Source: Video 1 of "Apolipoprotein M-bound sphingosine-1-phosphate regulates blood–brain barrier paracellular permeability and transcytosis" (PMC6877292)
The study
The authors use two-photon microscopy through an acute craniotomy over the somatosensory cortex of living, anaesthetised adult female mice, to test whether blood-borne apoM, the main carrier of sphingosine-1-phosphate (S1P), affects the blood-brain barrier.

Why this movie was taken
It is part of the basic test of paracellular permeability. Sodium fluorescein (NaFluo), a small hydrophilic dye, was injected into the blood as a bolus 1 min before the first recorded plane. Three panels, left to right: wild type; apoM-/- (apoM-deficient); apoM-/- given SEW2871, a selective agonist of S1P receptor 1, before imaging. Colour shows fluorescence relative to baseline (the first projected Z-stack), on a scale from 1 (black) through red and yellow to 5 (white); it is not raw dye brightness. Each frame is a maximum projection of a Z-stack about 114 µm deep (5 µm steps) containing pial and penetrating vessels and capillaries; one stack per min, 0 to 30 min. Scale bar 100 µm.

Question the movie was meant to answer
Does NaFluo signal in the brain parenchyma change over 30 min, and does it differ between the three groups?

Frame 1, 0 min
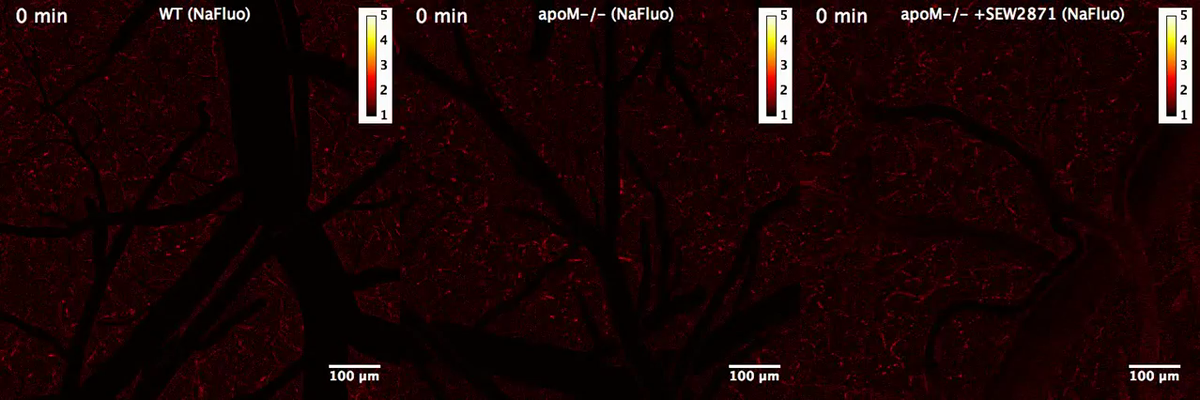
The cortical vessels of three living mice, from pial trunks through penetrating branches to capillaries, carry blood that has just received a bolus of NaFluo. Brain endothelial cells normally seal their borders with tight junctions, supported by pericytes and astrocyte endfeet, so a small hydrophilic dye that cannot readily cross membranes enters the tissue only slowly, mainly between cells. From other work, apoM-bound S1P acts on endothelial S1P receptor 1, which signals through Rac to strengthen cortical actin and junctions. Losing apoM should weaken that input; SEW2871 should restore it by activating the receptor directly. The experiment asks whether the paracellular route opens.

One minute after injection, none of the three cortices shows accumulation: the parenchyma lies near 1. The weak flecks and short segments in all groups lie mostly along capillaries, so they probably show plasma dye close to the peak of the bolus rather than leaks; in the study's companion NaFluo recordings much of the capillary network is lit at this time. Most large vessels look dark, and a few in the SEW2871-treated cortex only as faint as tissue, although all should be full of dye, because each region is compared with its own baseline, already high inside the lumen. This frame therefore sets the reference and cannot reveal differences in resting permeability; any leak should emerge as a sustained rise between the vessels while plasma dye is cleared.

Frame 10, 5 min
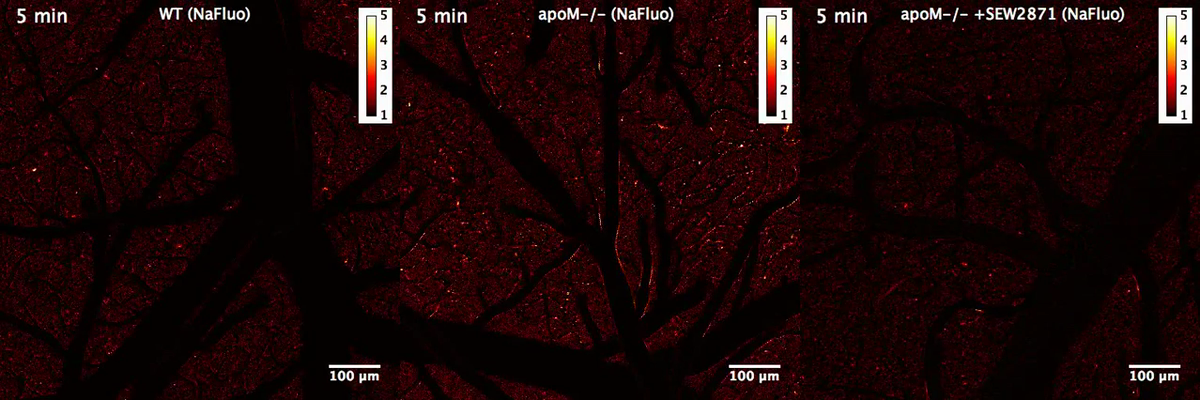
Plasma dye is already falling, and only the apoM-/- cortex gives a first hint of dye building up in the tissue. The capillary segments lit at 0 min fade within a minute, and by 3 to 5 min fine capillaries become dark threads against brighter tissue, as expected if NaFluo clears quickly from the blood. Between 2 and 3 min a grainy signal appears in all three cortices at once, strongest in apoM-/- and weakest with SEW2871. That step is poor evidence of a leak: in the study's companion recordings 10 kDa dextran shows the same step with no sustained rise after it, so imaging or image processing probably causes much of it. From 3 to 5 min apoM-/- tissue then creeps from about 1.16 to 1.20 times baseline, while the other two gain only about 0.01 to 0.02. This fits junctions loosened by lost S1P signalling, but is too small to settle the ranking.

In apoM-/-, thin bright lines edge a large vessel and its branches on both sides, peaking at 3 min and then weakening. Dye in the wall or perivascular space is possible; a slight widening or shift of the vessel would also place bright lumen over formerly dim tissue. The lines do not spread outward, so they are not yet evidence of focal leaks.

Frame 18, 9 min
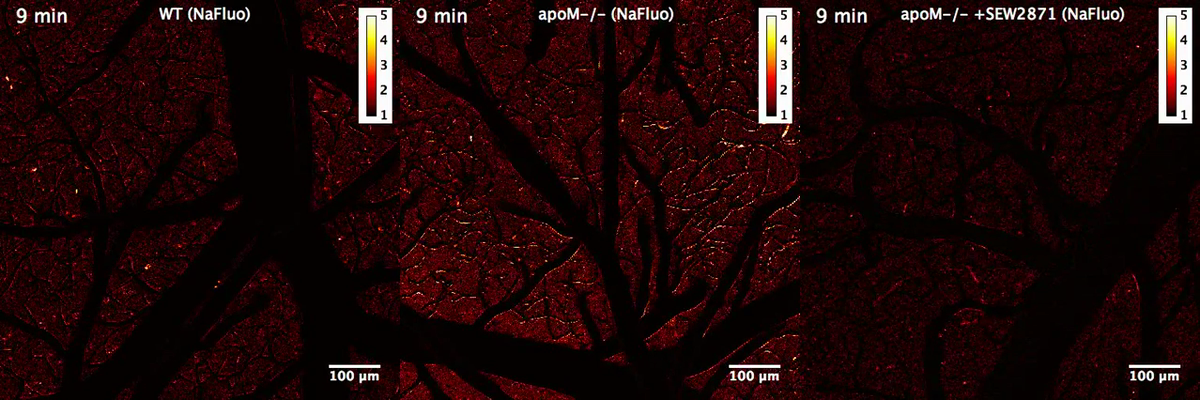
NaFluo keeps accumulating in the apoM-/- cortex, and the three groups now separate more clearly. Between 5 and 9 min the apoM-/- tissue between vessels rises gradually and diffusely, most in the areas bordering a large surface vessel, while wild type changes little and the SEW2871-treated cortex stays dimmest. A slow, widespread rise suggests many slightly leaky junctions along the microvessels, with dye diffusing through the interstitium, rather than a few ruptures. The ranking fits S1P receptor 1 signalling keeping junctions tight, though this is one field per group.

The capillary network stands out as dark threads in apoM-/- and, more faintly, in wild type: the lumen remains at or below its baseline while the tissue exceeds it.

Bright lines now also follow many apoM-/- capillaries, often on one flank only with a dark thread alongside. This favours slight tissue displacement relative to the baseline stack over the perivascular dye considered earlier, so the diffuse signal is the better leak measure.

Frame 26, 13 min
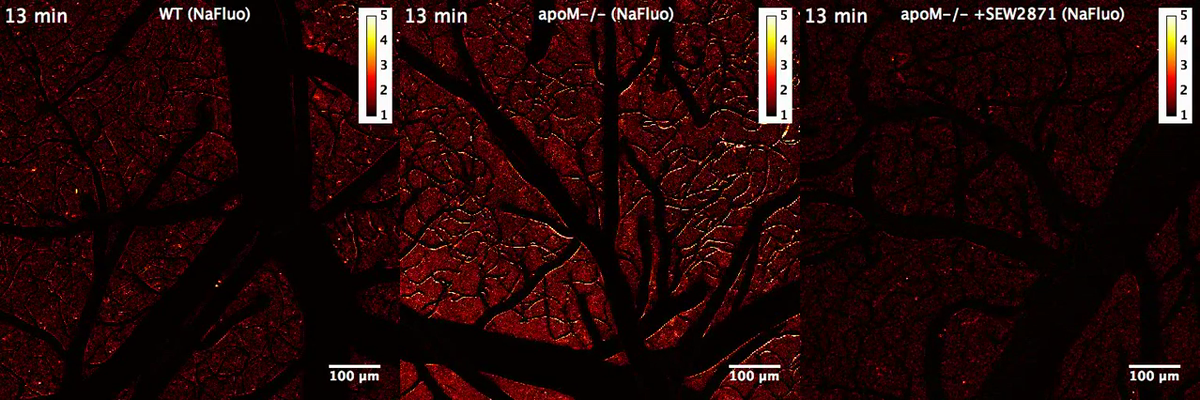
The apoM-/- cortex keeps taking up NaFluo from the blood. Between 9 and 13 min its tissue signal climbs steadily, to about 1.5 to 1.6 times baseline beside the large surface vessel and 1.3 to 1.4 farther away, while wild type changes little and the SEW2871-treated cortex stays near baseline. Continued rise as plasma dye is presumably cleared means entry still exceeds loss from the interstitium, as expected if endothelial junctions stay partly open. The broad gradient has no discrete plume; it could reflect leakier vessels in that region, or simply differences in baseline brightness or imaging depth. The SEW2871 result still fits rescue through S1P receptor 1.

The bright lines also strengthen. In apoM-/- those beside capillaries grow minute by minute across the interval, a new one appears along the oblique pial trunk at about 11 min, and fainter ones appear beside wild-type vessels. They stay thin without spreading, so small, progressive tissue shifts or vessel diameter changes remain likelier than a burst of leakage.

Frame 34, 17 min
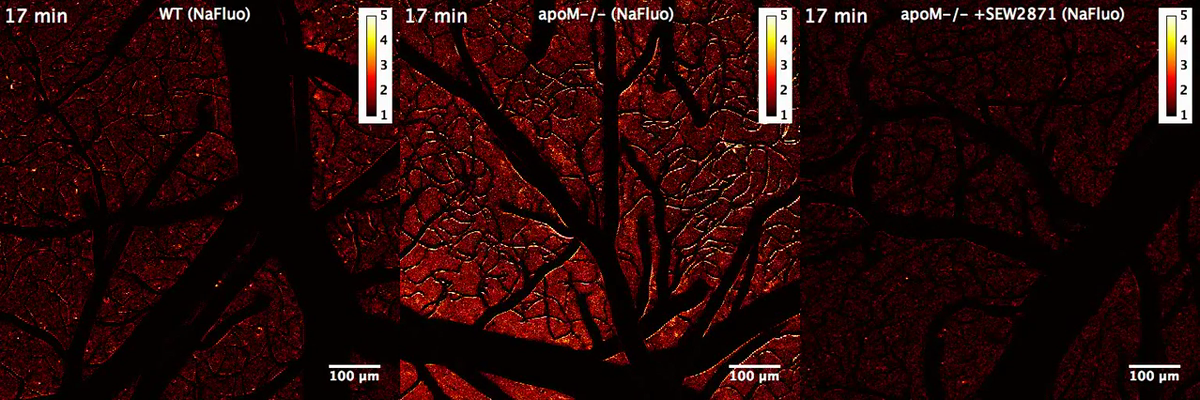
The apoM-/- barrier is still letting NaFluo through, with no sign of a plateau. From 13 to 17 min its tissue signal climbs gradually, to about 1.7 to 1.8 times baseline beside the large surface vessel. Diffuse patches on both flanks of the oblique pial branch, one of them between two pial branches, also stand out from their surroundings by about 15 min and persist, so the rise is not confined to the original region. Wild type gains slightly and the SEW2871-treated cortex barely changes, so the gap widens, in line with S1P receptor 1 restoring junctional sealing.

The tissue between capillaries brightens without halos around them. A small dye should diffuse across such short gaps within seconds, so its distribution cannot show which vessels leak. Nor do dark lumens mean that plasma holds less dye than tissue: each is scaled to its own baseline, and the gradient probably still points inward.

In apoM-/-, the bright lines keep their positions and one-sided pattern without widening, which further favours a lasting tissue shift over perivascular leakage.

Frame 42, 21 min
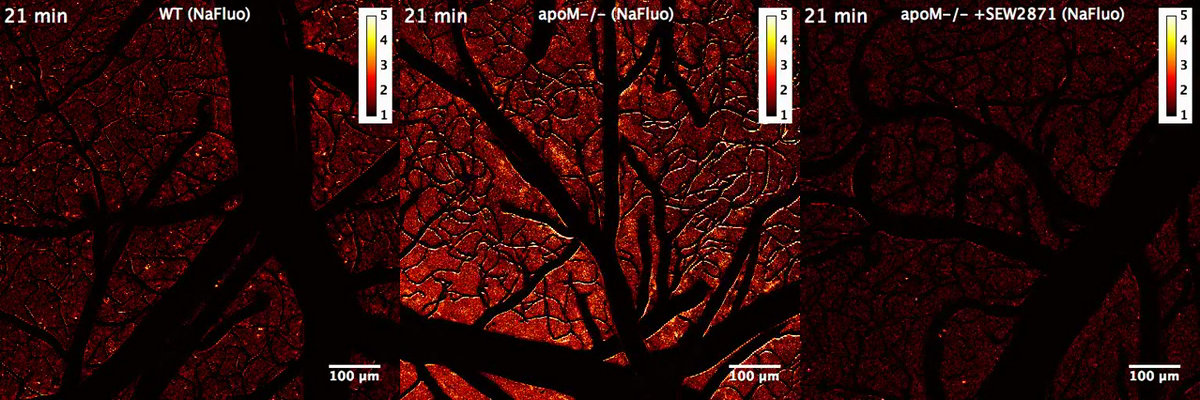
The apoM-/- cortex is still gaining NaFluo at 21 min. Its tissue signal rises gradually, without a jump, and reaches about twice baseline beside the large surface vessel. Wild type also drifts up, to about 1.3, and the SEW2871-treated cortex to under 1.2, as even a sound barrier may admit a little of this dye; both gains are far smaller, so the protection associated with S1P receptor 1 activation lasts.

The rise is also becoming patchier. The diffuse patches on either flank of the oblique apoM-/- branch strengthen together, to about 2.4 times baseline at their brightest. These broad patches have soft edges, unlike the thin lines, so tissue shift alone explains them poorly. Dye may be entering from pial or nearby vessels and spreading along the brain surface, but the projection hides its depth, and low baseline beside a large vessel could exaggerate the ratio.

Tissue dye reflects entry minus removal. In brain slices, vessels export fluorescein, probably through organic anion transporting polypeptides (PMC11513102), so reduced efflux could add to a junctional leak; this movie cannot separate the two.

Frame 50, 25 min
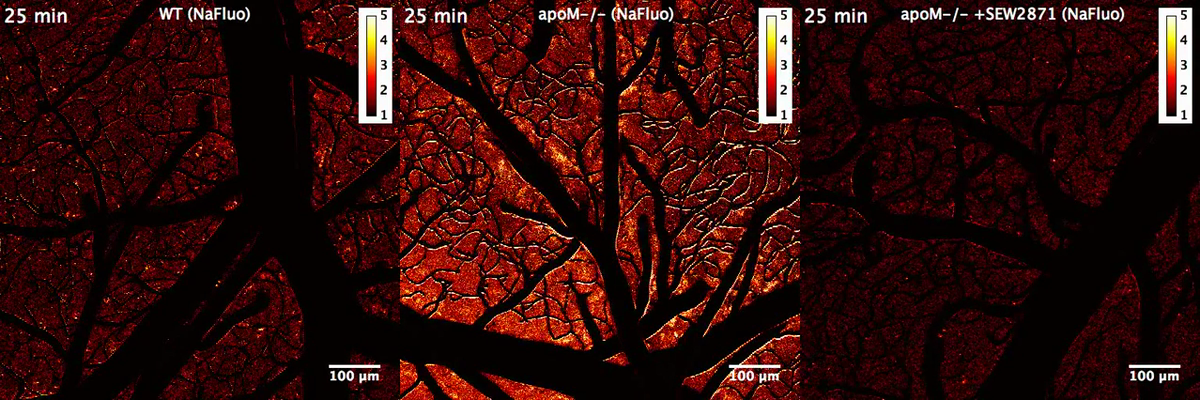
The apoM-/- cortex is still accumulating NaFluo, now most visibly in the patches flanking the oblique pial branch. Both strengthen steadily from 21 to 25 min and reach almost three times baseline in places, while tissue beside the large surface vessel gains more modestly, to just over twice. Wild type rises only slowly, by about 0.06 in these four minutes against about 0.2 in apoM-/-, and the SEW2871-treated cortex by less, so a general change in imaging is unlikely to explain the apoM-/- increase, and the effect of S1P receptor 1 activation persists.

The patches intensify without visibly expanding, which weakens my earlier idea of dye spreading along the brain surface. A small dye moving freely through the interstitium should travel roughly 200 to 300 µm in four minutes, so a patch this stable needs continued local entry, retention by cells or matrix, or a low local baseline that exaggerates the ratio. Continued entry through leaky nearby vessels is plausible, but the movie identifies no leaking vessel. The thin vessel-edge lines keep their positions.

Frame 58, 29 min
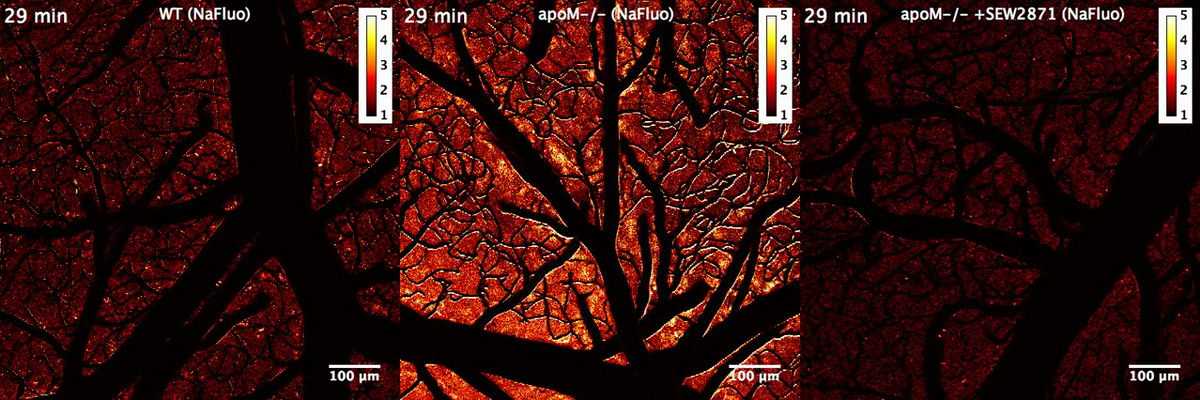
The apoM-/- cortex gains NaFluo as fast as at any earlier time, so net entry has not levelled off almost half an hour after the bolus. Its tissue signal rises by about 0.2 between 25 and 29 min, to about 2.2 times baseline on average, and most in the patches flanking the oblique pial branch, whose brightest parts exceed three times baseline but keep their outlines. Wild type continues its slow drift, to about 1.4, and the SEW2871-treated cortex reaches about 1.2.

Across the movie, the apoM-deficient barrier passes the small dye slowly and diffusely, without a visible rupture. The low signal in the agonist-treated mouse, which also lacks apoM, suggests that its vessels can still seal when S1P receptor 1 is driven directly; probably endothelial junctions have lost that support, rather than vessels being built abnormally. The treated cortex is even dimmer than wild type, which could mean extra tightening or just variation between animals.

NaFluo alone cannot exclude vesicles crossing the endothelium. In the study's companion recordings 10 kDa dextran does not build up in apoM-/-, which argues against bulk, unselective vesicular transport. More animals are needed to confirm the ranking.

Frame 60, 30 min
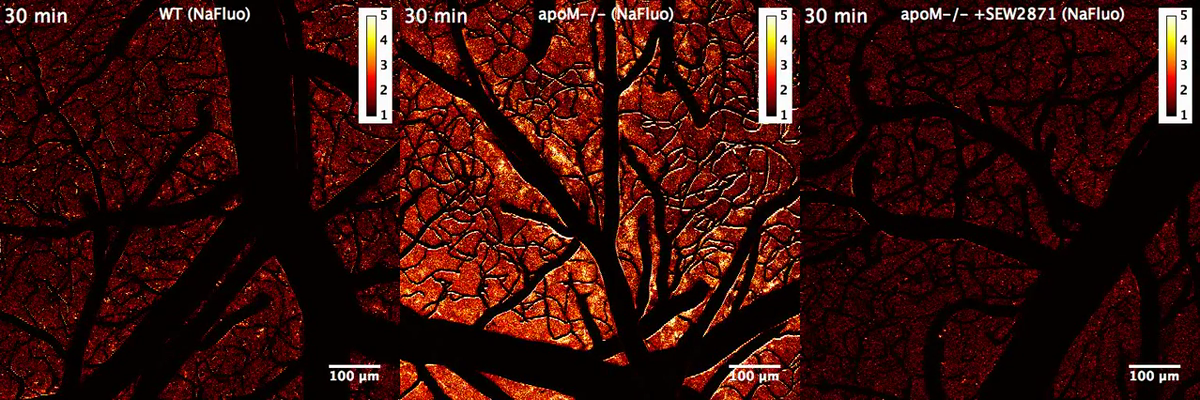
The apoM-/- cortex is still gaining NaFluo when the recording ends: its tissue signal rises by about 0.05 in this last minute, to about 2.3 times baseline on average, the same pace as in the minutes before. Wild type and the SEW2871-treated cortex end at about 1.4 and 1.25. One minute is too short to judge a trend by itself, but with an unchanged rate the movie closes without a sign of balance between entry and removal. The picture sharpens slightly in all three cortices at this last step, most with SEW2871, and no vessel moves measurably, so crisper vessel edges reflect the recording rather than new leakage or tissue movement.

In these mice, then, NaFluo builds up strongly when apoM is absent and only a little in wild type, and S1P receptor 1 activation in an apoM-deficient mouse holds the gain below the wild-type level. No open barrier is seen closing, so the movie supports protection and says nothing about how fast sealing returns. Fold change also depends on each baseline and is not itself a permeability value.

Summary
Brain endothelial cells seal their borders with tight junctions, so NaFluo leaves the blood slowly. From other work, S1P carried by apoM acts on endothelial S1P receptor 1 to support those junctions. At 0 min all three cortices lie near baseline, with short capillary segments lit by plasma dye that fade within a minute. A grainy signal appears at about 3 min in all groups, but 10 kDa dextran shows the same step in companion recordings, so it is probably largely an imaging effect. By 9 min the groups separate: apoM-/- tissue brightens diffusely between vessels, reaching about 1.7 to 1.8 times baseline near the large surface vessel by 17 min, twice by about 21 to 24 min, and three times in patches beside an oblique pial branch by 25 to 30 min. Wild type drifts slowly to about 1.4, and the SEW2871-treated cortex to about 1.25. Capillaries emerge as dark threads in every group, as expected if plasma dye is clearing while tissue dye is retained or rises. The slow, widespread gain in apoM-/- suggests many slightly leaky sites, probably loosened junctions, with no visible rupture. Thin bright vessel edges probably reflect small tissue shifts.

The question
Yes: parenchymal NaFluo signal rises over 30 min, and the groups differ. It climbs strongly in apoM-/-, to about 2.3 times baseline on average, only slightly in wild type and least with SEW2871. The difference is visible at 9 min, clear at 17 min and largest at 30 min. The movie answers this clearly for these three fields but only partly for the groups, because each is represented by one field; companion NaFluo recordings show the same order. The result fits apoM-S1P limiting paracellular leak through S1P receptor 1. However, fold change depends on each baseline and is not a permeability value, and NaFluo alone cannot separate junctional leak from vesicular transport or reduced efflux. The companion recordings show no build-up of 10 kDa dextran in apoM-/-, which favours a size-limited route over bulk vesicular transport.

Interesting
1. Dye accumulates unevenly in apoM-/-: patches on both flanks of the oblique pial branch stand out by about 15 min and strengthen without visibly spreading. They could mark leakier vessel segments, local retention or low baseline. The pattern is clear, its cause uncertain. Test: map unprojected, depth-resolved dye concentration against identified arterioles, venules and capillaries.

2. Net accumulation in apoM-/- continues to the last minute without slowing, while plasma dye is presumably falling. Persistent entry, slow removal or weakened efflux could explain this; brain vessels in slices do export fluorescein (PMC11513102). Confidence is high for the rise in this field, low for the mechanism. Test: measure plasma dye, fit entry and removal rates, and block organic anion transporters.

3. The SEW2871-treated cortex is dimmer than wild type, here and in the companion recordings. Direct receptor activation might tighten junctions beyond normal, but variation between animals or baselines could do the same. Confidence is low. From other work, a different S1P receptor 1 agonist reduces vesicular transport across injured brain endothelium (PMC9277863), so rescue alone does not prove a junctional route. Test: give SEW2871 or vehicle to wild-type and apoM-/- mice, with a receptor antagonist control, in enough animals.

